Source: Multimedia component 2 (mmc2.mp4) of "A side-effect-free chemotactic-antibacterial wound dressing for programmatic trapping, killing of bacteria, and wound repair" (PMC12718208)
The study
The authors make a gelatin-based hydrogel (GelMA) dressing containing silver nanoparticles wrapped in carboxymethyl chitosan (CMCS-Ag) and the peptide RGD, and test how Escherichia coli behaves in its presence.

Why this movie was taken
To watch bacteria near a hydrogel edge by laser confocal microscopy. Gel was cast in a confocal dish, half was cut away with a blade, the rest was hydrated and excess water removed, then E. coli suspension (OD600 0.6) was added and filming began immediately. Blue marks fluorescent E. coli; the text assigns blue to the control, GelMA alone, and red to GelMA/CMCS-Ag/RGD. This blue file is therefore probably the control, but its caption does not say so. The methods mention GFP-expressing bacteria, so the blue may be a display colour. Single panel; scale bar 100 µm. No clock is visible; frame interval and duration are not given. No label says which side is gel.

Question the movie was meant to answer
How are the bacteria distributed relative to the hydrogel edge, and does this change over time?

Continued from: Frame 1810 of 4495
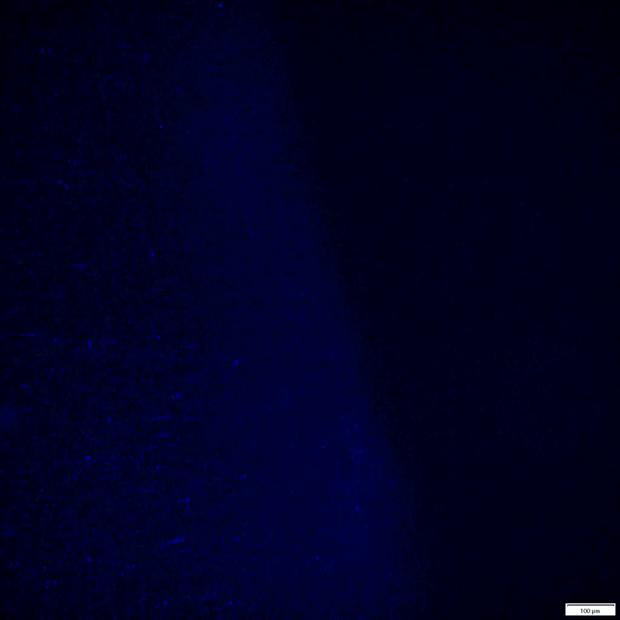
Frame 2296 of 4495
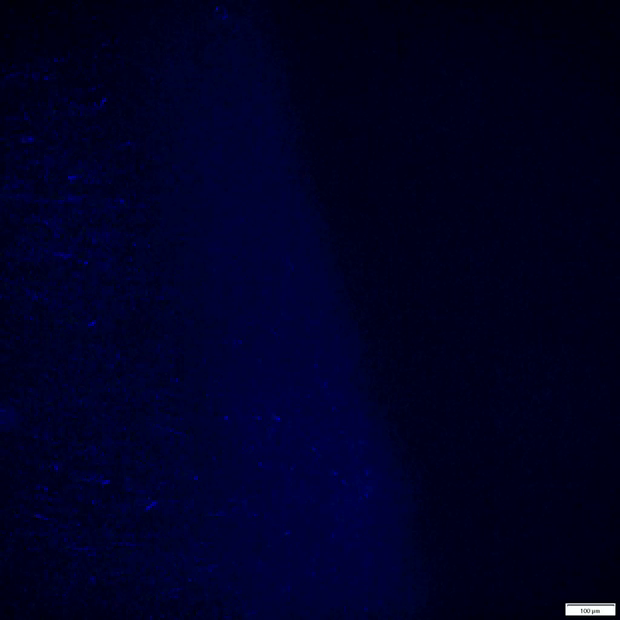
The current still carries *E. coli* toward the presumed gel, about 65 µm per eight frames far from the face and only about 10 µm within 150–300 µm. Free cells and short threads differ in each sample because this stream replaces them. Opposite the upper face, resolved cells thin out midway and are plentiful again by the end, when a fresh patch arrives; opposite the lower face no such recovery occurs, so the supply is uneven rather than simply sharper in focus.

The glow beside the face grows brighter and slightly wider, to about 330 µm beside the lower face, while few cells are resolved within it. Bacteria are probably accumulating out of focus where the liquid stalls, even though no dense layer of resolved cells forms on the gel.

Near the lower face, the loose group of points lies where creeping streams meet. One signal moves about 120 µm up along the face over some 320 frames, slowing as it nears that place. Such signals linger for hundreds of frames without needing attachment or attraction. The far side stays almost empty, and chemotaxis remains untested.

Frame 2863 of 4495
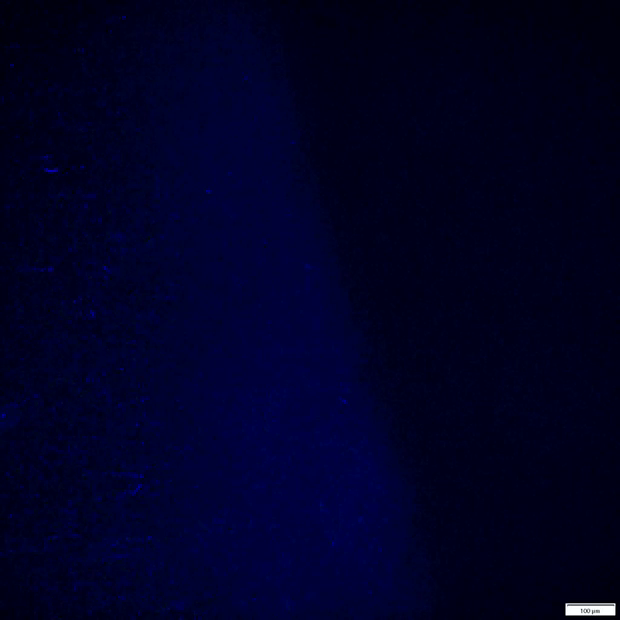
The suspension keeps flowing toward the presumed gel, and the glow in front of its face keeps growing. Far from the face the population advances about 65 µm per eight frames, so turnover of free cells and threads is delivery rather than mixing in place. At the start, a patch of points and bent threads roughly doubles the cells resolved several hundred micrometres from the upper face, then passes within about 130 frames. Cells far from the lower face do not rise with it, so it is a genuine pulse in supply, not only a sharper image.

The glow gains nearly a tenth in brightness along the whole face and widens to roughly 310–350 µm, while resolved cells stay few inside it. The pulse leaves no band of resolved cells at the gel; its cells may have joined the out-of-focus light, but the frames cannot trace them.

Near the lower face, signals still creep toward one another. One moves about 60 µm down the face in 290 frames and slows, another about 45 µm up in 320 frames, so individual cells or clumps linger for long periods even as the loose group changes shape. The far side stays almost empty, so exclusion holds. Chemotaxis remains untested.

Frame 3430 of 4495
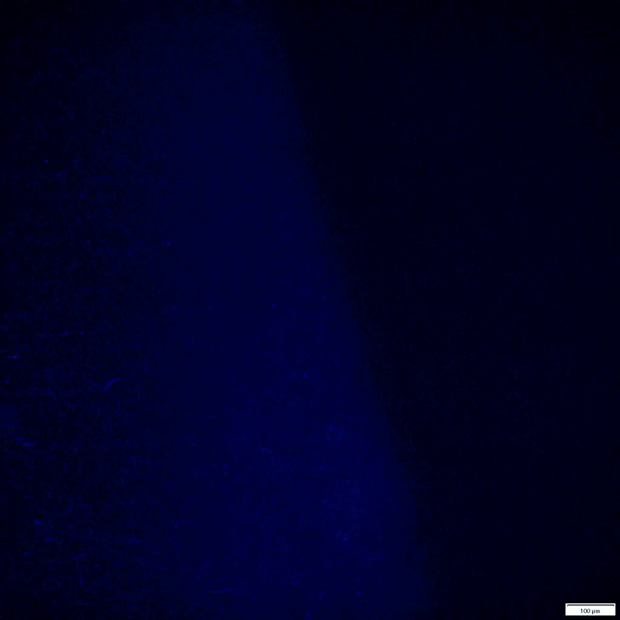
The suspension still flows toward the presumed gel, more slowly than before, about 60 µm per eight frames far from the face and only about 12 µm within 150–300 µm. A faint rounded patch far from the gel, perhaps an out-of-focus deposit on the glass, stays fixed throughout, so the field is not sliding and the motion belongs to the bacteria and their liquid. Late on, several short threads and points appear upstream, then most are gone by the next sample, again consistent with an uneven supply.

The glow beside the face continues to brighten and to spread outward, to roughly 330–370 µm, while resolved cells opposite both parts of the face decline. This is probably slow net accumulation out of focus, although the face still carries no dense layer of resolved *E. coli*.

Near the lower face, one signal travels about 175 µm toward the place where the creeping streams meet, decelerating over more than 400 frames. The pocket therefore gathers slow-moving cells or clumps rather than refilling and emptying quickly.

The gel boundary neither advances nor retreats clearly in this interval. The far side stays almost empty, and chemotaxis remains untested.

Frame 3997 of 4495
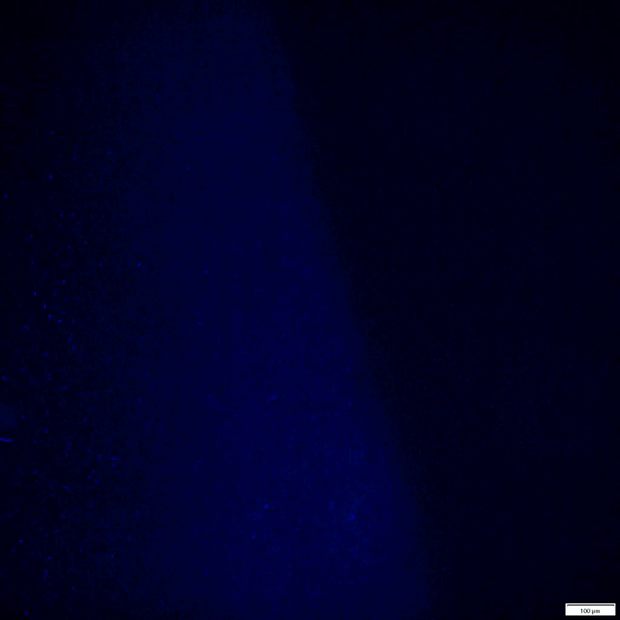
The suspension still flows toward the presumed gel, about 60 µm per eight frames far from the face, and the supply of resolvable bacteria is dwindling. Cells resolved 450–650 µm away fall by roughly a third to a half during the interval, and few remain resolved nearer. The compact points conspicuous at the end, about 500–650 µm from the face, do not add to this number; they are probably single cells or small clumps brought through focus, made clearer by the image.

The glow beside the face brightens slightly more and holds a width of about 330–370 µm, with no dense layer of resolved *E. coli*. Fewer focused cells beside a persistent, brighter glow fits bacteria being held out of focus near the gel, but dilution of the incoming suspension and masking by the glow could also thin the resolved cells.

Near the lower face, signals keep converging. One approaches from above by about 170 µm over some 420 frames, and late on another comes up from below by about 100 µm in some 140 frames. The bright signal about 100 µm from the edge at the end is part of this slow inflow. The far side stays almost empty, and chemotaxis remains untested.

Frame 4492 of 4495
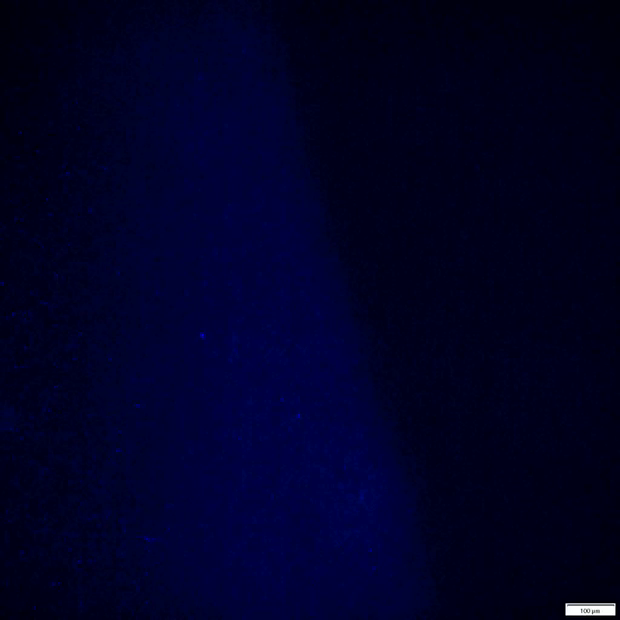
The current continues to the end, at about 55 µm per eight frames far from the face, still directed toward the presumed gel. It therefore has slackened since the early frames but has not stopped. Short threads and streaks lie roughly along this inflow, while the number of cells resolved upstream keeps falling.

The glow beside the face reaches its greatest brightness, about twice its starting level above the dark side, and extends roughly 350–370 µm from the face. Fine speckles within it near the lower face suggest that it includes unresolved bacteria. *E. coli* therefore probably have accumulated along the gel above or below focus, although they form no dense layer of resolved cells and light released by damaged cells cannot be excluded.

Near the lower face, one bright signal creeps about 50 µm up the face, slows, and then stays within about 15 µm for the last 290 frames or so, where the opposing slow streams meet. The far side stays almost empty, so exclusion holds at this probable GelMA-only edge. Flow accounts for delivery and stalled liquid for the lingering, so neither attraction nor avoidance is shown; chemotaxis remains untested.

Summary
An *E. coli* suspension, carried by flow, met a probable gel face that excluded cells. No time stamps exist, so times are frame numbers. The bacteria drifted toward the face throughout, as passive cargo does: far from the lower face they advanced about 90 µm per eight frames at the start and about 55 µm at the end, always slowing within the last few hundred micrometres. From about frame 1030 to 1300, the stream opposite the upper face slanted along it.

Signals against the face were mostly not attached. They crept along it, typically at 10–40 µm per 100 frames, downward from above and upward from below, toward a near-still place on the lower face. Liquid arriving from the front and both sides must leave vertically.

A diffuse glow built up in front of the face. Measured above the dark side, it about doubled between frame 1 and the end, and spread from no distinct band at first to roughly 200 µm by frame 559, 250–310 µm at frame 1810 and 350–370 µm at frame 4492. Resolved cells thinned meanwhile, most strongly inside the glow. Cells probably gathered above or below focus where flow stalled, although masking by the glow and loss of sharpness contribute.

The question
Largely answered for distribution, not for cause. The bacteria stay on one side of the edge throughout, so the presumed gel excludes them, and their distribution changes: resolved cells reach the edge at first, whereas later a broad glow occupies that zone and resolved cells lie mostly farther away. If the glow comes from cells, they gradually accumulate near the gel. Flow explains delivery, so neither attraction nor avoidance is shown. In other work, evaporation-driven flow alone carries bacteria to a droplet's edge and concentrates them there [PMC11922317]; that is one possible driver here.

The companion movie, probably the CMCS-Ag/RGD gel, also shows steady drift toward its boundary. It builds no such glow in the liquid: resolved cells stay numerous, a sparse strip lies in front of the boundary, and a thin line of slowly creeping cells collects beside it. The difference could reflect the dressing, but also flow, focus or a single run of each. The gel side and treatment are unlabelled here.

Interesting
1. The glow widens and brightens, and fine speckles appear within it near the lower face late on. This could be cells settling or trapped in stalled liquid, or fluorescence released by damaged cells. The growth is certain, its source is not. Test with z-stacks, a viability dye and fluorescent beads.

2. Opposing creep along the face meets on its lower part, and one signal there stays within about 15 µm for the last 290 frames or so. A stagnation point could give bacteria long contact with a dressing without any attraction. The creep is certain, its link to the glow is not: the glow grew by a similar factor along the whole face. Test with non-motile cells or beads, and with evaporation prevented.

3. The edge appears some 25–40 µm farther toward the empty side by the end, although a fixed patch far from it stays put. The gel may be shrinking or eroding, or cells creeping beneath it; the stronger glow may also merely reveal the edge better. Low confidence. Test with beads embedded in the gel and side-view sections.

4. Threads tens of micrometres long, occasionally about 120 µm, recur, and similar ones appear in the companion movie. They may be filamentous cells, suggesting blocked division, or chains or aggregates; shared occurrence points to the starting culture rather than the gel. Their presence is certain, their identity is not. Test with membrane and DNA stains on the starting culture.

